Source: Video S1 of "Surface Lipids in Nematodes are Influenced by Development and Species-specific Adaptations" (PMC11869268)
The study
The authors use 3D-OrbiSIMS, a surface-sensitive mass spectrometry method, to analyse the outermost ~50 nm of adults and larvae of two nematodes, Caenorhabditis elegans and Pristionchus pacificus, in wildtype and daf-22 mutants (peroxisomal fatty acid β-oxidation). They then ask whether surface chemistry matters when the two species meet.

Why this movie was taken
It accompanies the behavioural part, on contact-dependent interactions between the species. A wildtype adult P. pacificus (the large, dark worm) is filmed with wildtype C. elegans larvae (the small, thin worms). P. pacificus has teeth-like denticles in its mouth. Single panel, greyscale, no fluorescent marker. In the paper's plate assay, five P. pacificus adults are put with C. elegans larvae on an unseeded NGM plate for 2 h; it is not stated whether this clip comes from such a plate. Frame interval, playback speed and scale are not given. A text overlay appears in some frames.

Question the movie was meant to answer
How does the adult P. pacificus behave towards the C. elegans larvae around it, in particular when its nose touches one?

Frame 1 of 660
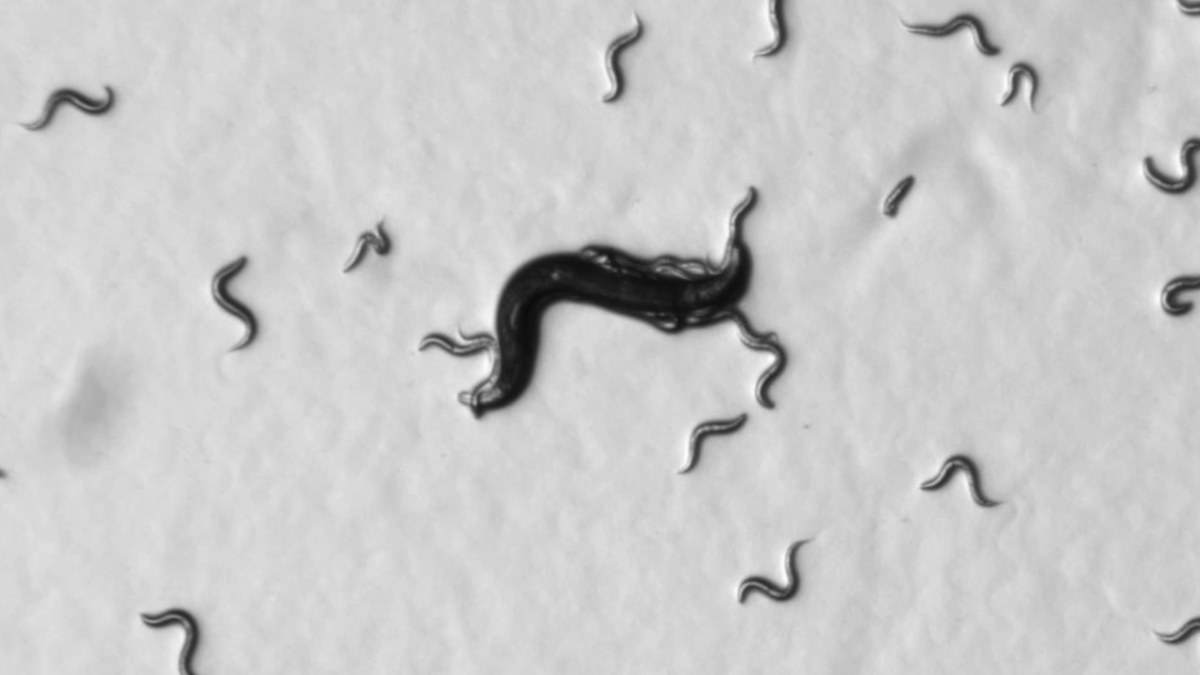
A predator is sharing a surface with potential prey: one *P. pacificus* adult among many much smaller *C. elegans* larvae. Both species crawl by passing dorsoventral bends along the body, with muscle working against a pressurised cuticle. From other work, predatory *P. pacificus* have the wide-mouthed form with a large dorsal tooth and an opposing tooth, and coordinate tooth strokes with pharyngeal pumping (PMC5677172). Contact between the nose and the prey surface can start the tooth stroke (PMC12867699), and they largely spare their own kin. Sensory endings at the nose probably read the other worm's cuticle, so its outermost lipids could help decide whether a touch becomes a bite. The movie probes that moment of contact.

At present the adult lies in a broad bend, with several larvae pressed along its flanks. Capillary force in the water film probably holds them there, so flank contact alone says little about attack. One end of the adult curls against an upward-pointing larva; a pale band inside it may be the pharynx, which would make this the head. A second larva lies across the other, paler tip. No bite can be claimed from this frame. Most scattered larvae hold sinuous crawling postures; one short, straight body stands out and may be inactive or damaged. A single frame cannot show who is moving.

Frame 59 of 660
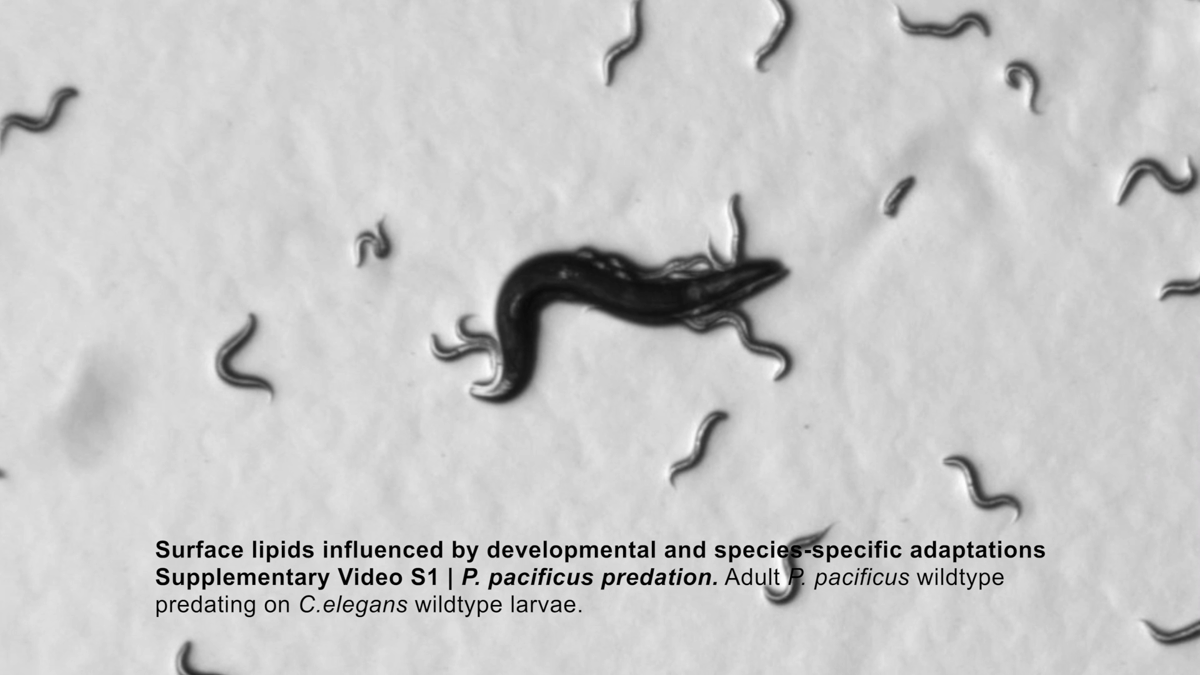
The adult is sweeping its head from side to side, but the order on screen is probably reversed. The free larvae slide tail-first, each slender tail drawing back toward the ground behind it as if retracing its own path; so many animals backing up at once points to backward playback. Read forward, the adult's outstretched head would bend to one side, swing across and curl onto the upper larva, rather than uncurl and leave it. Alternating contraction of opposing anterior body-wall muscles produces such searching, which carries the nose's sensory endings past nearby cuticles.

The sweeping end can now be named: when it straightens, a pale tube runs from its blunt tip to a round pale body beside the dark gut, as expected for a pharynx and bulb. The opposite end narrows to a fine pale point with no such organ, so it is the tail, and the larva there lies along the tail, away from the mouth.

The authors' caption calls this predation, but no puncture is visible. The larvae at the flanks keep changing their bends, so at least some are alive and probably struggling against the water film. The short, straight body stays fixed, strengthening the case that it is inactive or dead.

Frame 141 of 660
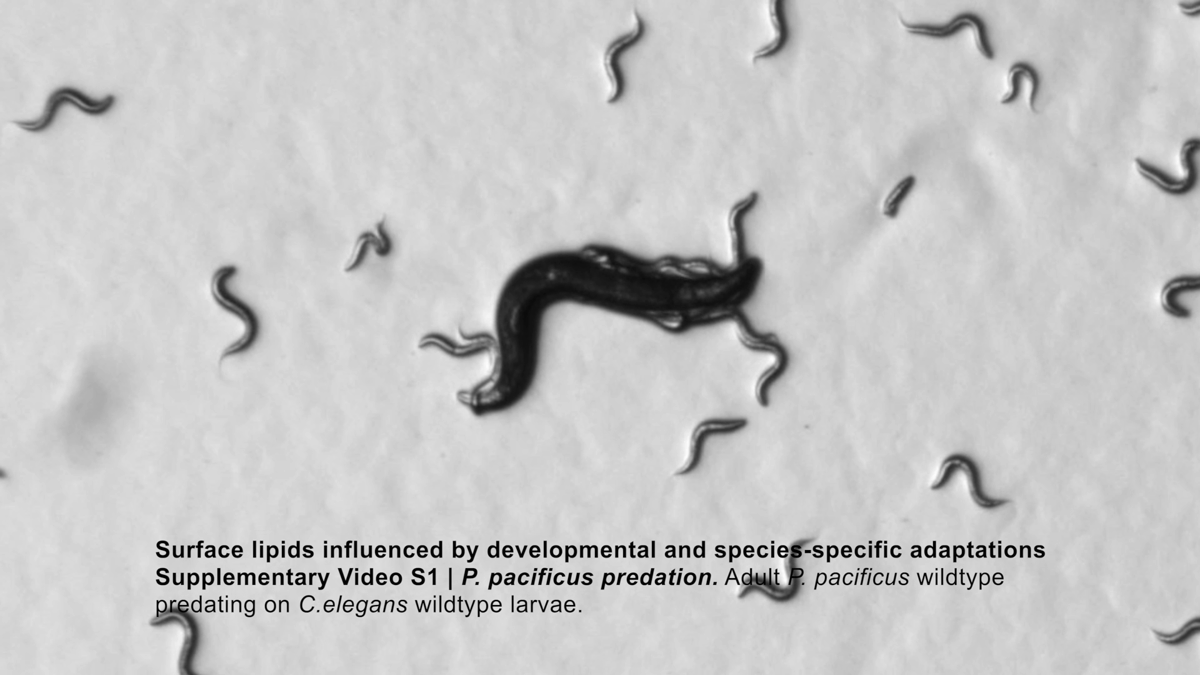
The adult searches locally with its head while its midbody keeps the same broad bend. For the first part of the interval the clip still runs backward as the head reaches outward. Then, at about frame 76, every worm retraces its postures at once and the free larvae begin to crawl blunt end first, so from there the order of events can be trusted. In that true order the head draws in from full stretch, dips toward the lower larva's side, crosses the midline and hooks up beside the base of the upward-pointing larva. Reversing the bend requires one side's anterior body-wall muscles to shorten as the opposing side relaxes, letting the nose sample both flanks without moving the trunk.

The final hook brings the nose close to the upper larva's flank, apparently just short of it. No tug or wound is visible. The upper larva holds its base against the adult and bends its free end, while the lower one steadily re-curves, so both are still driving their own muscles. A slender projection beside the nose while it was extended is probably a larva stuck alongside the head, and should not be read as a tooth.

At the tail, the larva lying along it is drawn into a crosswise position as the tail shifts, with no wounding.

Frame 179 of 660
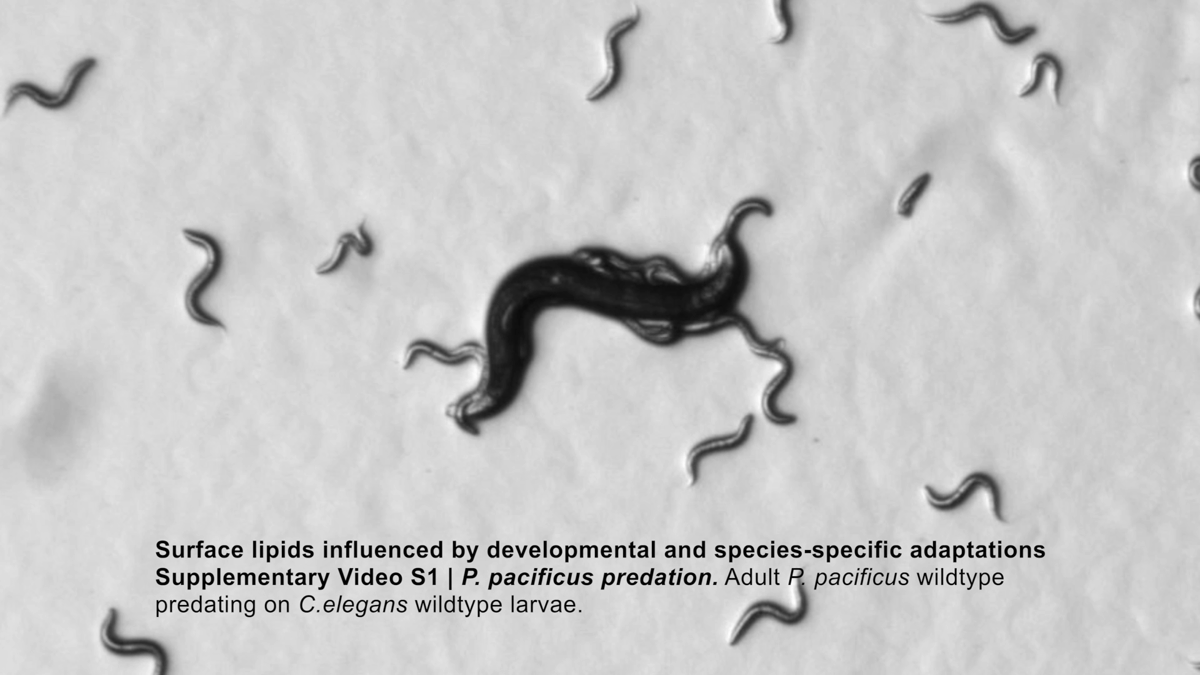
The adult's nose meets the upper larva and stays on it. At about frame 147 the head, already hooked, curls inward until its tip lies against the larva's flank, and by about frame 151 the larva's body is bent at exactly that point. The bend remains there to the end of the interval, so this is sustained nose contact and the best candidate so far for a bite. The inner-side anterior muscles probably keep contracting to press the nose on the prey, while the trunk stays nearly still; the field begins to be magnified slightly, so the adult's apparent spread is not crawling.

The larva first straightens in line with the nose, then abruptly hooks its free, blunt end over. At least that part of its neuromuscular system works. The flick could be an escape response to being touched or bitten, but ordinary flexing would look alike. In other work nose contact can trigger the tooth to puncture prey cuticle (PMC12867699); here neither tooth nor wound is resolved, so a bite is probable at most.

At the tail, a larva stays crosswise with only a small change of angle. It is at the wrong end to be held by the mouth, so sticking in the water film probably keeps it there.

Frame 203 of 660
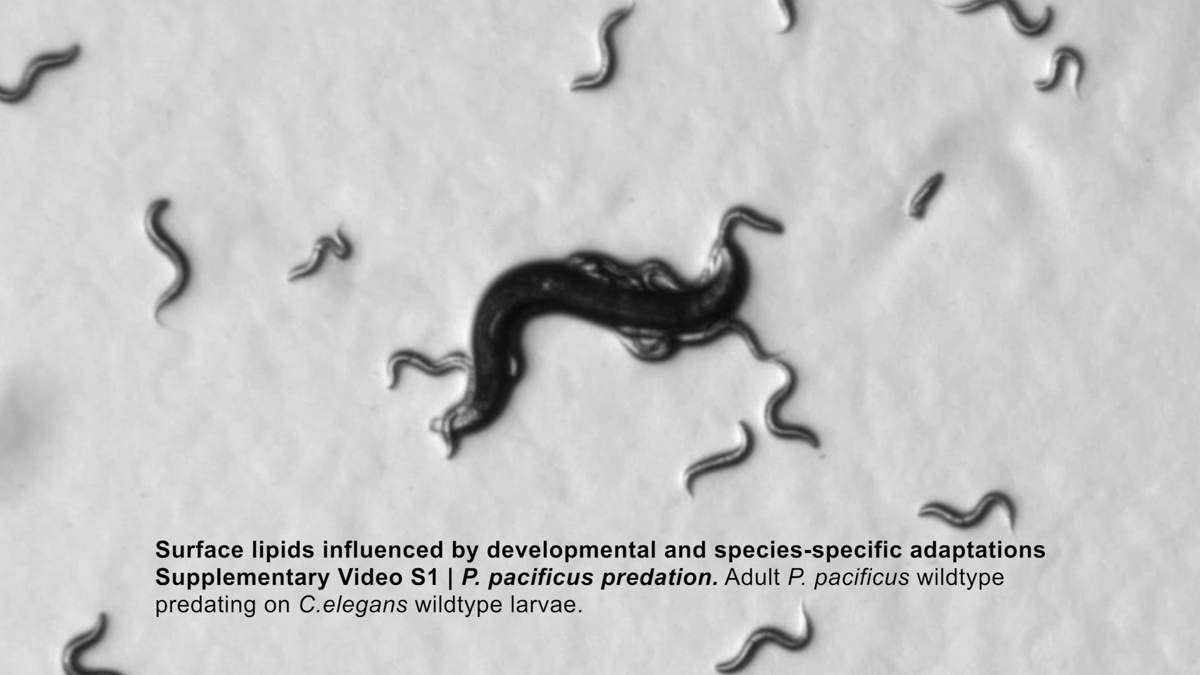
The adult has stopped sweeping and keeps its nose on the upper larva: the head holds its deep curl and the trunk its bend, and most of the spread across the field is continued slight magnification. Holding this shape probably needs only steady muscle tone on the inner side of each bend. Search giving way to stillness with prey at the nose is what a bite or the start of feeding would look like, and in other work predatory states are slow ones (PMC12867699). Resting against the larva remains possible, because the mouth itself is not resolved.

The larvae do most of the moving. The upper one first tightens its hook, then opens it and reaches sideways with its blunt end, pivoting about the point where the nose touches it. The lower one uncurls its free end outward. Their changing bends, without the adult's head moving, make active flexing more likely than passive pushing, so the larva at the nose has not been disabled.

At the tail, the crosswise larva pivots to a steeper angle as the tail shifts slightly. It stays attached, probably by the water film.

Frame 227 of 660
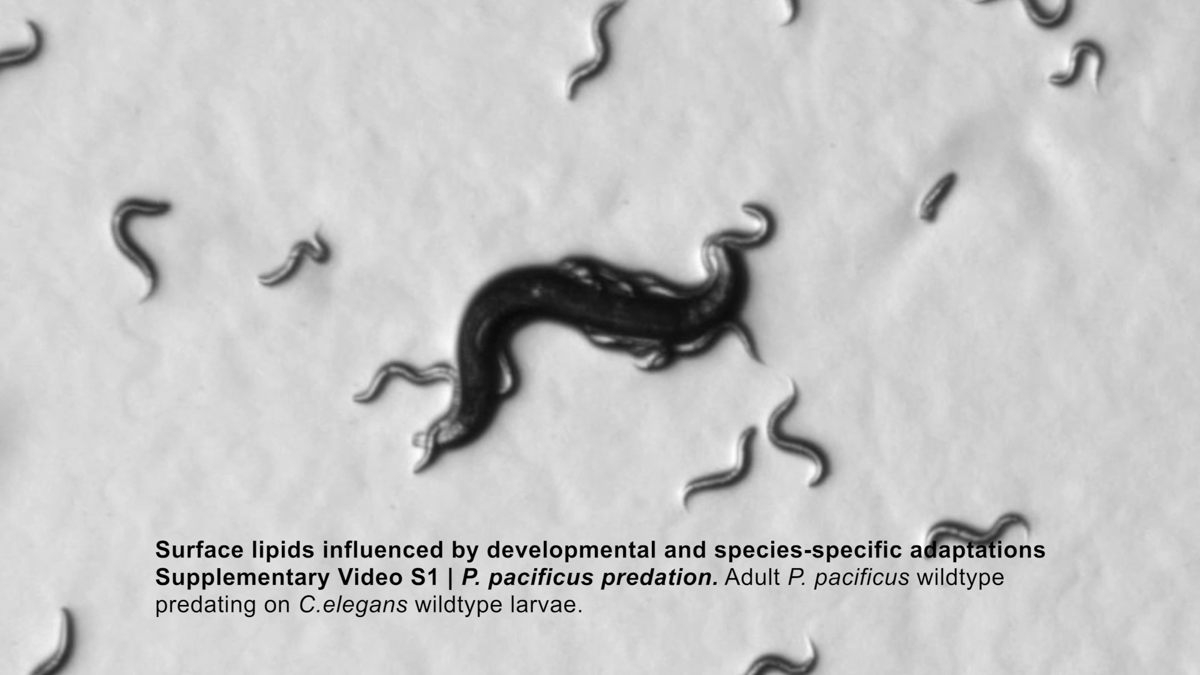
The adult stays put with its nose against the upper larva, while the larva works its free body. Its blunt front swings outward, then steadily rolls into the opposite hook, and a little more of its body now reaches beyond the adult's nose than when the nose first settled on it. With the head nearly still, this is probably the larva's own opposing muscles alternating and pulling forward, yet it does not get away. A mouth grip that lets the body slip slightly would look like this, and so would strong adhesion.

The "lower larva" in my earlier notes was at least two animals: a gap now opens between a thin, tapered end that stays against the adult and a sinuous larva that crawls off intact, head first with its slender tail trailing. The adult makes no visible turn or lunge toward it. These two had probably only touched end to end, so this is not an escape from a bite. A predator already occupied at its nose may also have little scope to respond.

At the tail, the crosswise larva swings closer to the adult's long axis yet remains attached, with no visible wound.

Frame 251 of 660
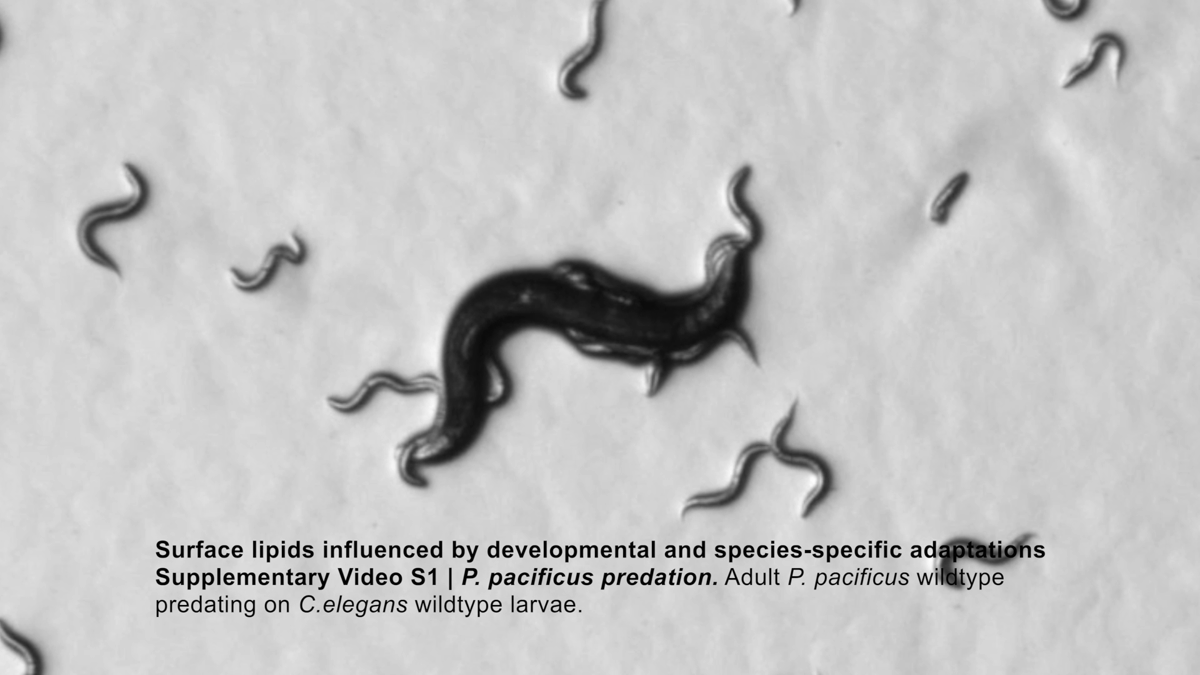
The adult keeps its nose on the upper larva while straightening its head slightly, so the tip now presses across the larva's body and the larva bends sharply there. Beyond that bend the larva opens its hook, swings its blunt front upward and settles into a shallow S; behind it, the rear of its body stays arched along the side of the adult's head. Vigorous bending on one side of a fixed point is what a gripped, living animal should show. The tooth and any wound are still too small to see, so this is a probable hold, not a proven bite.

On the lower flank, another larva progressively pushes a blunt end out from the adult's side, probably bending against the water film. At the tail, the larva lying across it changes from a nearly straight point into an inward hook, so it too is probably still flexing.

Away from the adult, the larva that had crawled off comes into contact with another free larva, with no obvious recoil yet.

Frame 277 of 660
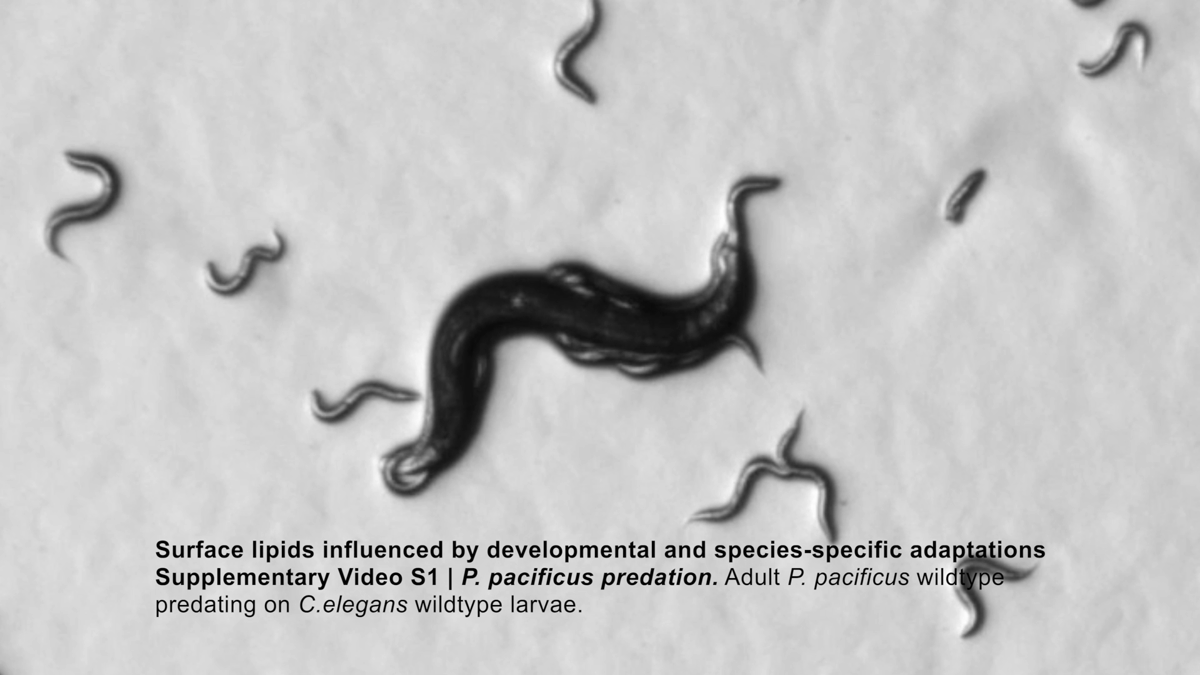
The adult holds the upper larva at its nose while a second larva curls around its tail. At the nose, a dark band now crosses the larva exactly at the adult's tip. The larva straightens and then bends its blunt front sharply outward, and its rear stays along the adult's head. The band shows close contact at the mouth, although it could be the pressed edge of the head as well as an opened jaw.

At the tail, the larva's inward hook tightens step by step until its free end has come round to form an almost closed loop about the adult's tapering tip. Because this is the tail, the mouth cannot be holding it. The larva is probably bending around the tail under its own muscles while the water film keeps it close, and I see no opened cuticle.

On the lower flank, the blunt end that had pushed out folds back against the adult, as expected if the film recaptures a flexing larva. Nearby, a larva leaves the adult's flank near the tail, crawling head first and intact, and the adult does not turn toward it. That contact was away from the nose, so it does not test the nose's response.

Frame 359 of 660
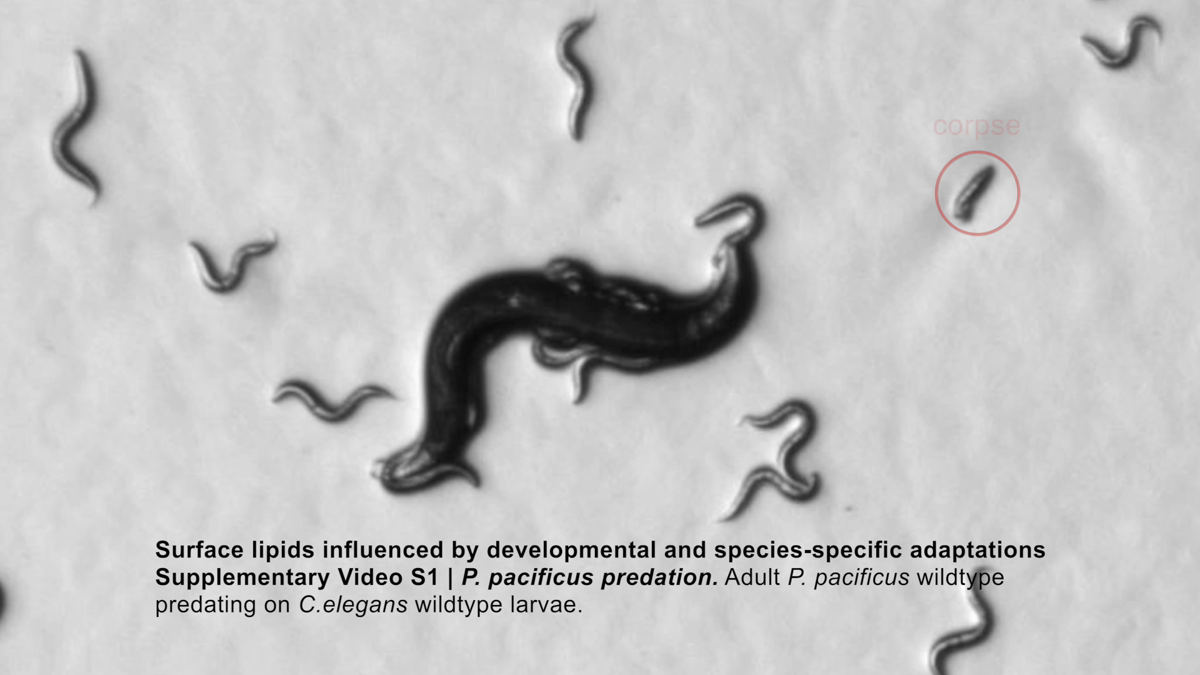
The authors' label now identifies the short, straight body as a corpse, fitting its lack of movement throughout. Its small length could reflect a collapsed body or lost contents after a bite breached the pressurised cuticle, but this movie shows neither its killing nor the culprit.

The adult remains nearly still with its nose on the upper larva. That larva straightens, then hooks its front the other way, so its muscles still drive alternating bends about the fixed point. At the very end of the interval its rear begins to lift off the side of the adult's head.

At the tail, the larva stays folded around the adult's tip like a hairpin while its free end pushes farther out along the other side. It is probably working its way past the tail rather than being held. Along the lower flank, a tapered end draws in and a blunt end emerges farther along, probably from a different larva.

Of the two free larvae in contact, the one that had crawled away from the adult now moves tail-first, back toward it. This is a reversal, which *C. elegans* often makes when its front is touched; here the neighbouring larva is the likelier trigger, since the adult has not moved.

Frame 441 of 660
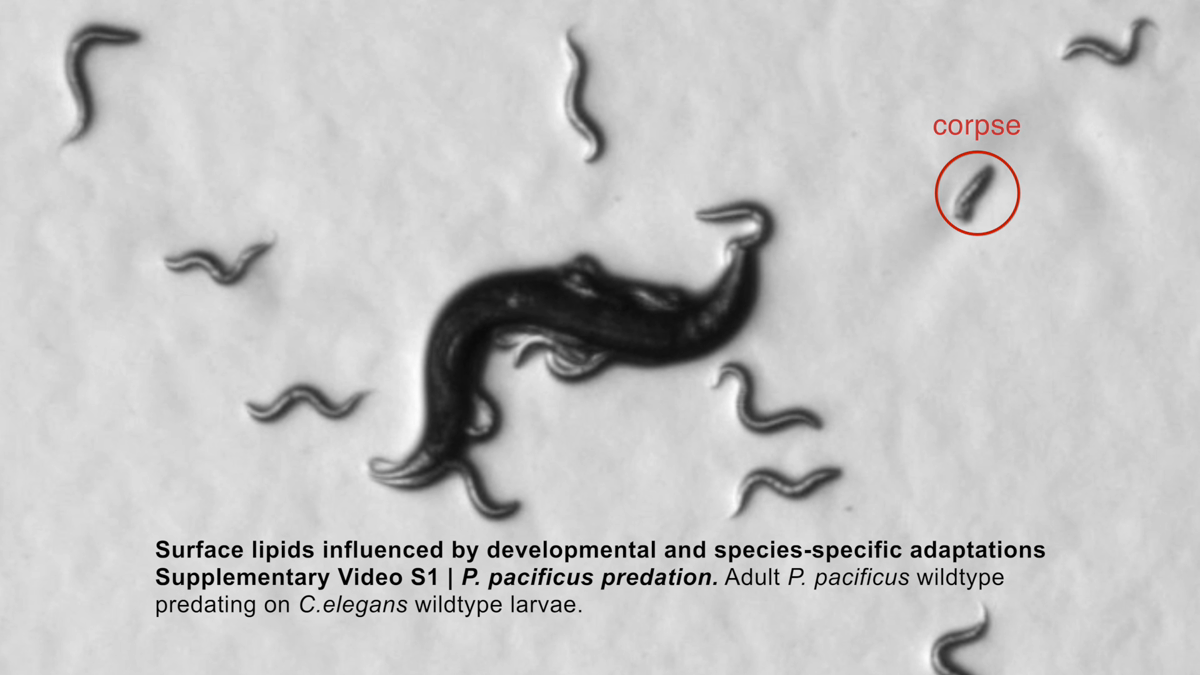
The larva at the adult's nose comes loose everywhere except at the nose, which is the strongest sign of a bite so far. At about frame 361 its rear springs off the side of the adult's head within a few frames and lies free as a thin, pale, kinked strip. By about frame 401 this strip hooks over the nose. The larva's front, turgid and dark-edged, flattens its hook, flicks up and straightens, but the length of body beyond the nose hardly changes. The film along the head can no longer be what anchors it, so a grip by the mouth is now the likelier explanation, though sticking at the very tip is not excluded. The limp rear suggests lost turgor from a puncture, which is a guess; no leak or tooth is seen.

At the tail, the folded larva slides round the adult's tip and its front grows longer and swings away, showing that it was never gripped. An arched body just above it is probably another larva. On the lower flank, the projecting end folds back, and later a slender end emerges nearer the trunk's bend.

The two touching free larvae separate intact, and one keeps backing tail-first until it lies close to the adult's outer curve. The adult does not turn toward it. The corpse stays still.

